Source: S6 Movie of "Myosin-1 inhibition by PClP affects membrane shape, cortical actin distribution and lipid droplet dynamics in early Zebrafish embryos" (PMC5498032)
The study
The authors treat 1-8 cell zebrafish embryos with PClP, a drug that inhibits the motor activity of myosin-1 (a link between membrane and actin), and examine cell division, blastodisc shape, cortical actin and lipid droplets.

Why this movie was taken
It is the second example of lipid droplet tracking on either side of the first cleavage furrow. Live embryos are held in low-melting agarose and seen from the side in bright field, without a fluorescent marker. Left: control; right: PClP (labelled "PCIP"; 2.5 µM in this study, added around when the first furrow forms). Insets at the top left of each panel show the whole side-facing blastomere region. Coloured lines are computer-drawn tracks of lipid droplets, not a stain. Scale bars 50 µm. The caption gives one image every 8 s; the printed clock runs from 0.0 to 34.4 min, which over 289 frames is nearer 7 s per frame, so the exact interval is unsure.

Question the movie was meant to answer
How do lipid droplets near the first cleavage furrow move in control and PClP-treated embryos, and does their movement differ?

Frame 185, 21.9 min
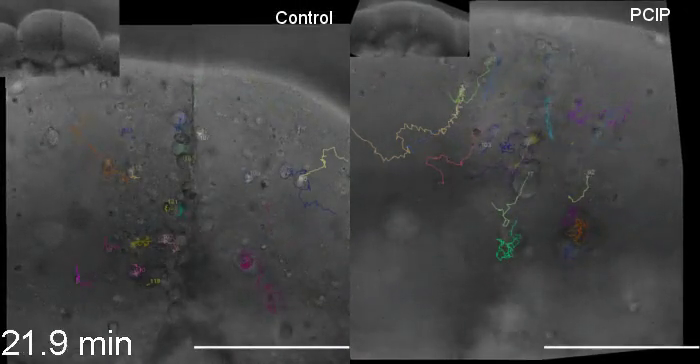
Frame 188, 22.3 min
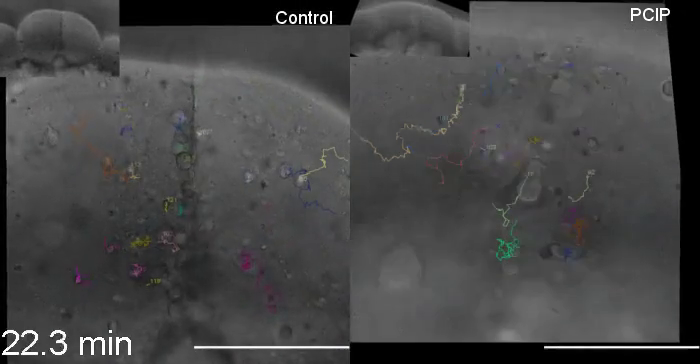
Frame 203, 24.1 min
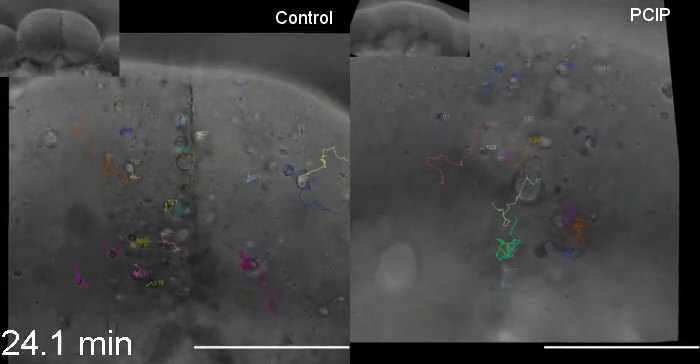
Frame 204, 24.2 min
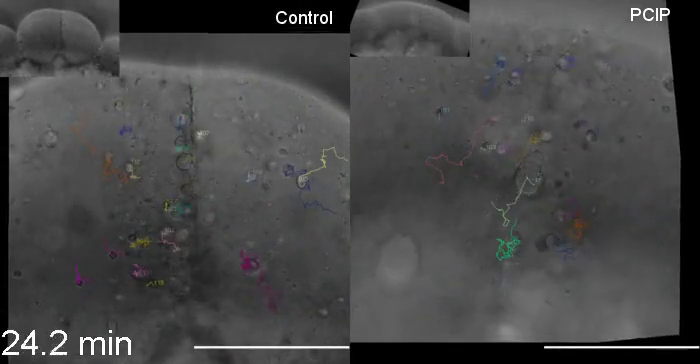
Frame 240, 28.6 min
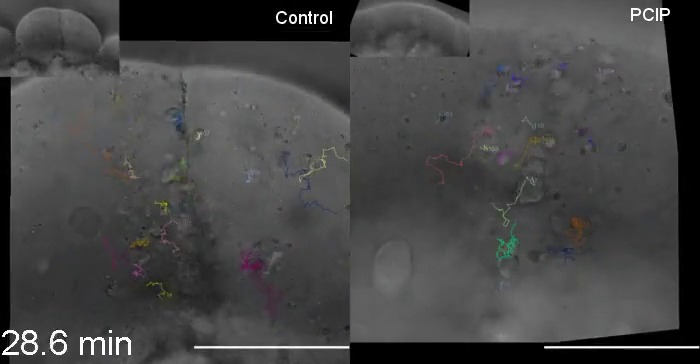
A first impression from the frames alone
Flank furrows of the PClP embryo start, stay shallow for over ten minutes and flatten away. Frames: steps appear from about 18.5 min, persist through focus changes at 22.3 and 24.2 min, fade by 28.6 min and leave a smooth dome by about 30-31 min, while control clefts at comparable sites become deep. Inference: the embryo may still specify furrow position and begin contraction but fail to deepen or hold the furrow. This separates furrow placement from furrow stability as possible points of failure. Internal walls could have formed without an outer cleft, since the control itself shows a nearly flat surface over an apposed boundary.

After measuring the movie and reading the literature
Drug-treated fish embryo's third furrows form, then vanish
In both treated zebrafish embryos that could be followed, the outer furrows of the third division appeared and then smoothed away while control furrows stayed, an event the source paper already reports and marks on a graph.

Cause and mechanism cannot be tested from these bright-field movies, and the reader's 'fails to deepen' came out against the second treated embryo. What remains is this: at both flank sites of the treated embryo a furrow starts and then disappears from the outer surface, while both control furrows stay.

The steps are visible by about frames 140-150. Measured against the convex hull of the outline, the left step peaks at 2.7 pixels at frame 165 and is near baseline by about frame 231; the right peaks at 3.9 at frame 188 and reaches baseline at about frame 256. Baseline is about one pixel, so the left signal is modest. Control clefts reach 12-18 pixels. A focus change at frame 186 shifts the depths slightly but both steps are seen on either side of it, and most of the fade comes later.

The same appearance and loss is seen in S1 and S5, which appear to show one embryo, so the count is 2 of 2 treated embryos. In S1 the furrows become clear notches, about 13-19 pixels deep at frames 113-122 on that panel's own scale, before falling to 2-4 pixels. Shallowness is therefore 1 of 2 and may come from view or focus.

This is the authors' own result. The text says treated embryos reach eight cells, then lose all furrows, and that myosin-1 serves furrow formation and maintenance. Fig 2A marks the third furrows and SEM shows no boundary later. S7 Fig, drawn from S5 and S6 movie data, is labelled '3rd furrow initiated' at about 14.5 and '3rd furrow dissolved' at about 33.5 minutes; S1 Text says it gradually dissolved. 

Some evidence speaks against complete loss of walls: Fig 4F still shows indented segments at 2 hours, S1 Fig C retains some outlines, and the authors say optically invisible furrows may exist. The paper counted nuclei: eight in the arrested embryo.

Durations should not be relied on. S5 and S1 appear to be one recording with clocks differing about 2.5-fold, though the match weakens in late frames. The S6 and S1 controls also look like one embryo by eye, without a decisive match, so they should not be counted twice.

The nearest other paper opened, on zebrafish Aurora B mutants, already separates starting a furrow from maturing it. Only a depth trace is added here. The observation is sound and not new.

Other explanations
1) Focus, rotation or registration makes the steps come and go (about 5%): for, the panel is rotated and refocused, depths shift slightly at frame 186 and the right site is near the edge; against, both steps span the cut and fade slowly at two sites. 
2) Oblique view or focal plane makes deeper furrows look shallow (about 30% as a reason for shallowness only): for, S1 PClP notches are deep and the text says proper furrows form. Not tested in S6. 
3) The outer cleft closes over an intact internal wall (about 20%, not excluded): for, the control's first boundary is nearly flat outside, Fig 4F still shows indented segments at 2 hpf in a PClP embryo, and the authors concede invisible furrows may exist; against, SEM at 2 hpf shows no cell boundary, and actin and membrane stains show no regular cells. 
4) Normal relaxation between divisions: against, control clefts persist. 
5) General toxicity or an off-target effect of PClP: untested. In the paper blebbistatin at the same stage leaves the first furrow standing, which argues against a generic loss of dividing ability as sole cause but does not settle it.

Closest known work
PMC5498032 (source, opened): same movie data, same event named, timed and interpreted; it differs only in not measuring depth. Nearest other papers opened (passages only): PMC2686166, zebrafish cellular island/Aurora B mutants, with delayed and shortened furrows, which separates furrow initiation from a myosin-II-dependent maturation phase; different cause and no start-then-loss in the passages read. PMC3630083, motley/birc5b mutants, fail to initiate ingression and become syncytial; different. Left as new: only a depth trace, and the remark that depth reached differs between two PClP embryos.

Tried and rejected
A first outline trace of the PClP inset jumped to the black registration wedge on the right and was replaced by a trace confined to a band. The S1 PClP trace failed in early frames (about 50-74, left corner) and at about 167-185 (jumped inside the embryo; 64 px values), so those values are not used. Template matching of S6 to S1 was inconclusive (best 0.62 control, 0.53 PClP), though the S6 and S1 controls look like one embryo by eye. S5 PClP matched S1 PClP up to 0.78 in broadly increasing order at one scale, but poorly in late frames and at another scale (0.41-0.49); if they are one recording, S5 10.3-20.8 min equals S1 about 33-60 min, a clock difference of about 2.5-fold. S6 itself was not calibrated. Searches gave no closer match.

